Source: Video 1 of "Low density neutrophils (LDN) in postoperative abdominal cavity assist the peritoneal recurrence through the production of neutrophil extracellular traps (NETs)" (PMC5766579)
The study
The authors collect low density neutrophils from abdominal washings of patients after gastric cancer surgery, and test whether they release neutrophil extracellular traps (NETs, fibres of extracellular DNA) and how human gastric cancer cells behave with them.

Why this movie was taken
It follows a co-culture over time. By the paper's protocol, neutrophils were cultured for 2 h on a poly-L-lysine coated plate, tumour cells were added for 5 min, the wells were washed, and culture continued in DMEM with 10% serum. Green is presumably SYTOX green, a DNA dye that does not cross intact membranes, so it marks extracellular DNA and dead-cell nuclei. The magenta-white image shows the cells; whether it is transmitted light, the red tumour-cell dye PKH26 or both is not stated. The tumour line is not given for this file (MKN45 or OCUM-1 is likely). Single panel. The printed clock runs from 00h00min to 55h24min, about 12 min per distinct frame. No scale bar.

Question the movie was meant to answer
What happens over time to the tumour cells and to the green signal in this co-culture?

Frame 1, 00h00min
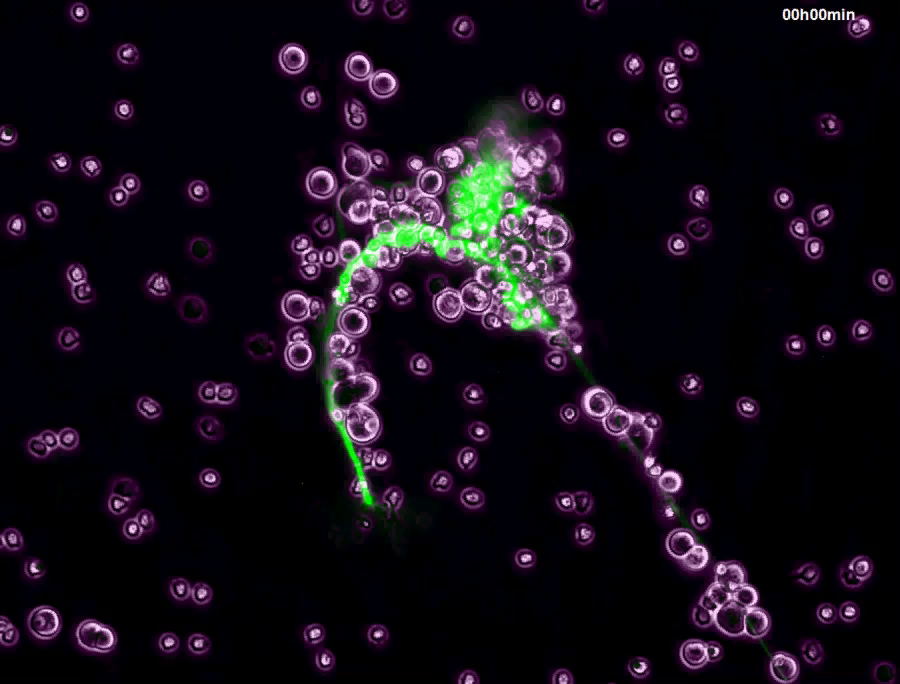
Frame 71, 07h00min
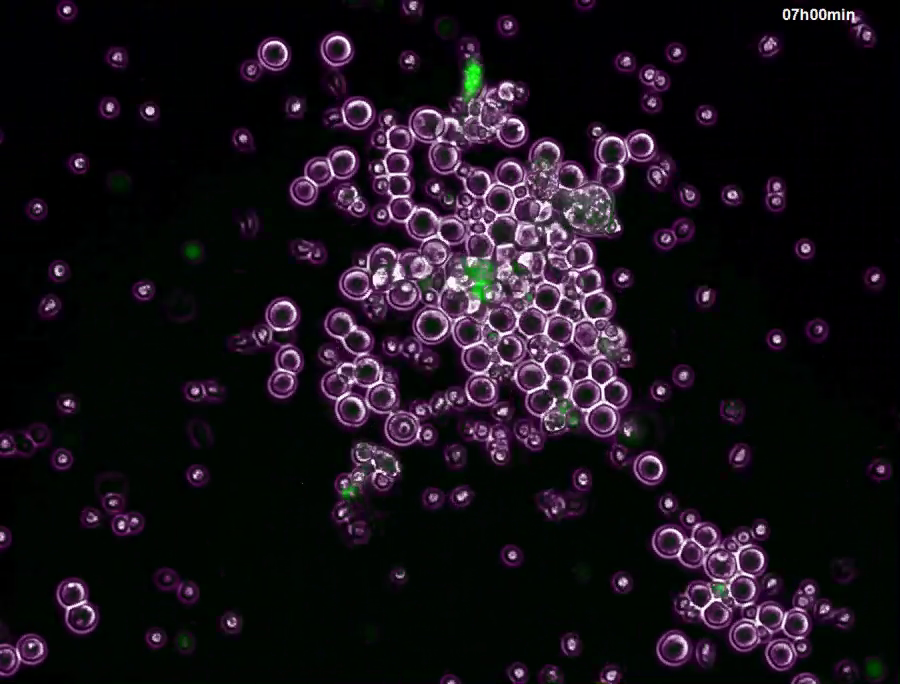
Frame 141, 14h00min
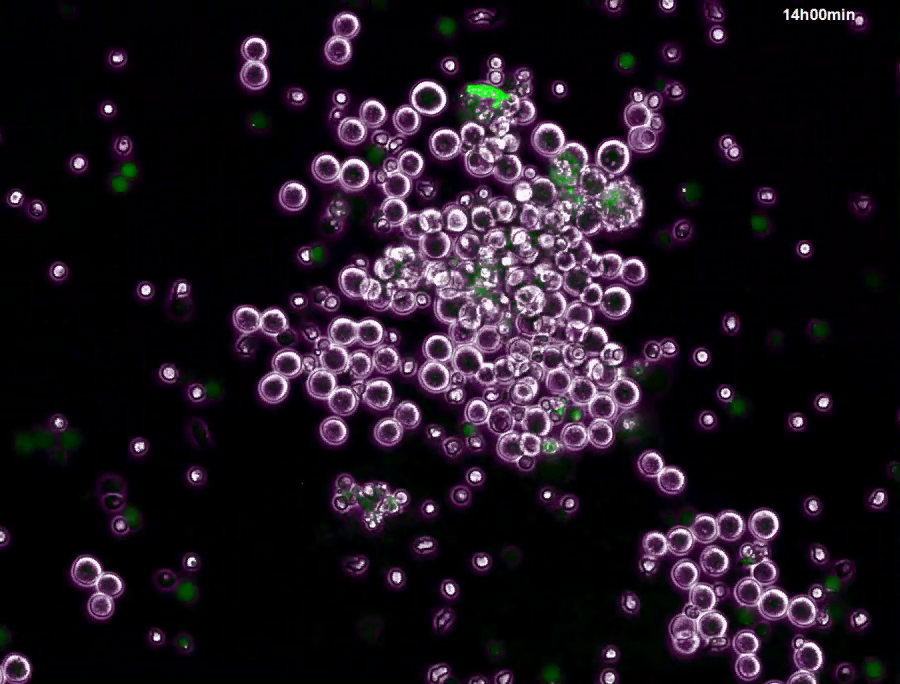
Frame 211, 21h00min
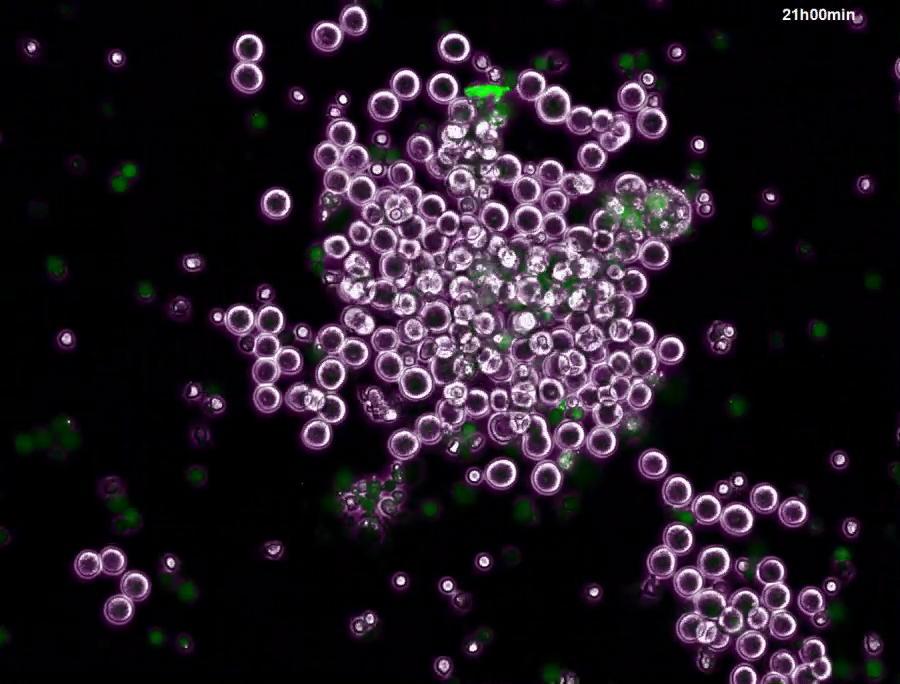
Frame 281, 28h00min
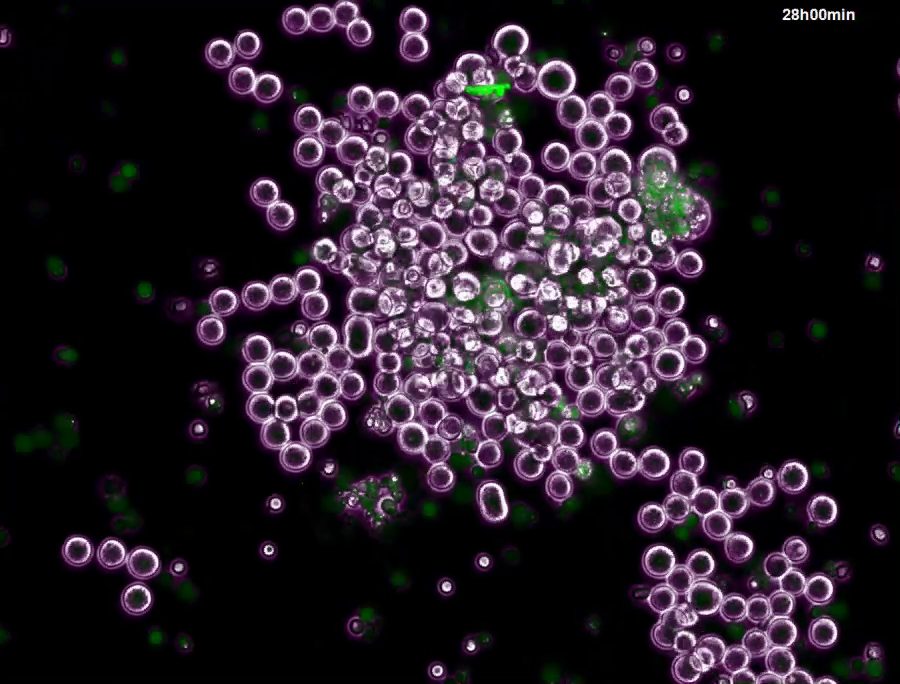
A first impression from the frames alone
A compacted DNA piece is carried through the cluster together with a granular clump. Seen: a piece condenses at about 2 h and travels eight to nine tumour-cell diameters by 6.5 h, crossing tumour cells that move far less. At 4.7 h a round granular body lies against it, and granular small cells are still beneath it at 6.3 to 14 h. Travelling company fits active transport better than drift. Inference: neutrophils or a macrophage from the washings gather, compact and drag chromatin. Elastic recoil of a strand is the main alternative.

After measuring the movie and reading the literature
DNA clump moves stepwise through a tumour-cell cluster
In one movie, one compact lump of extracellular DNA moves about eight tumour-cell widths in two bouts separated by a pause, while eight tumour cells checked along its route move about half a cell width or less; what drives it was not tested.

The cause of this movement is untested: no marker identifies the cells, motility was not blocked, and tethers would be invisible. What follows is one event, one DNA piece in one movie.

When neutrophils release their DNA, tumour cells stick to it. The authors report that the cells then grow while the DNA gradually disappears, and suggest serum DNase. They do not mention that a compact piece of this DNA can travel and last.

The piece is sharp at the right margin of the cluster at 2 h. Condensation there is uncertain, since a blurred green cloud at the same margin comes into focus over frames 7-21. By 6.5 h it has moved 244 px net, 8.4 tumour-cell diameters. Thirteen trackable tumour cells moved a median of 4.5 px, and eight along the route 1.4-16 px, five of them with weak matches. Two other green fragments moved 7 and 13 px net. Drift does not explain it.

The motion comes in steps: wandering, a 154 px run in 72 min with a backward step, a half-hour pause, an 83 px run upward, then a stop. It then stays almost fixed for over 40 h with similar green signal while tumour cells grow around it. One elastic recoil does not fit; successive release of several tethers could.

The first reader's granular companion does not hold. That body touches the piece at 4.3 h, shifts about one cell width and stays behind, with separation growing from 21 to 65 px (by eye). The granular cells below the piece later are another group.

During the second run a small bright object sits at the leading end. Followed independently, it stays 3-11 px from the tip in 19 of 19 frames (58-76), and it is brighter than the halo at the sides. But it could not be followed when that run began or during the first, longer run. Its steps do not match those of the piece's centre and only loosely match the tip (8 steps). Free small cells barely migrate. It may be a passenger.

I put motile attached cells at about 0.4, strand tension at 0.35 and passive displacement at 0.2. The nearest opened work shows macrophages engulfing NETs, not transport of a lasting lump. The other two movies lack the DNA channel. Needed: more fields, CD66b and CD14/CD68 labels, an actin inhibitor, and one-minute imaging.

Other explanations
1. DNA strands under tension, with tethers releasing in turn (about 0.35). For: the large green strand shortens and fades over frames 1-45; a faint green tail trails the piece at frames 45-50; invisible strands would do. Against: not one recoil; a 30-min pause, then a second bout in a new direction, away from the bulk DNA. Serial release is not excluded.
2. Passive displacement as the cluster flattens, or by fluid, with the piece lying on top (about 0.2). For: flattening during frames 33-45 overlaps the start of bout 1; some small cells of the top clump also rearrange. Against: tumour cells checked move 17 px at most; the piece later stays put for over 40 h.
3. Artefact: drift, splice, or objects joined by the tracker (under 0.05). Against: registration, continuous images, stable area and green. A first linking did jump and was redone.
4. The green object is chromatin of a dead cell rather than a NET piece (about 0.2, compatible with the others); SYTOX cannot tell. It is ragged, about 30-50 by 12-20 px.

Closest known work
Nearest opened: PMC7977263 (passages): CD14+ synovial macrophages engulf SYTOX-labelled NETs, with live-cell imaging. Same: living cells handling NET DNA. Differs: uptake, not displacement of a lasting lump; no tumour cells. PMC13574648 (passages): live imaging of neutrophil-macrophage co-culture with SYTOX Green, DNA 'processed', not quantified; no transport in the passages read. PMC5604741 (passages): neutrophil swarms and DNA strands around alum in vivo; no strand transport in the passages read. PMC5766579 (opened, source): NETs hold tumour cells and fade. Abstract or title only: PMC6043642 and PMC6749074 (aggregated NETs), PMC7448108 (chemotaxis and NETosis imaged together), PMC9959986 (shape change of DNA-histone meshes during degradation). What is left as new: one filmed case of a compact DNA piece moving about eight cell widths and then lasting two days. Nine searches of titles and abstracts in open papers found no equal; movies and text of unopened papers may contain one.

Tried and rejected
Nearest-centroid linking jumped to the core fragment at frames 20-30; reseeded. Template tracking of the granular body drifted to other cells, correlations 0.2-0.6 around frames 43-50; replaced by positions read by eye. The 'topright tumour' template jumped after frame 44 and was dropped. The first tip-cell measure (24 of 24 frames) was tied to the piece by its search box, so I replaced it by free tracking (19 of 19). Step correlation with the centroid stayed near zero in both versions. 15 of 28 tumour circles failed tracking. One paper id opened from memory was an unrelated ecology paper. No scale bar, so no speed in micrometres.

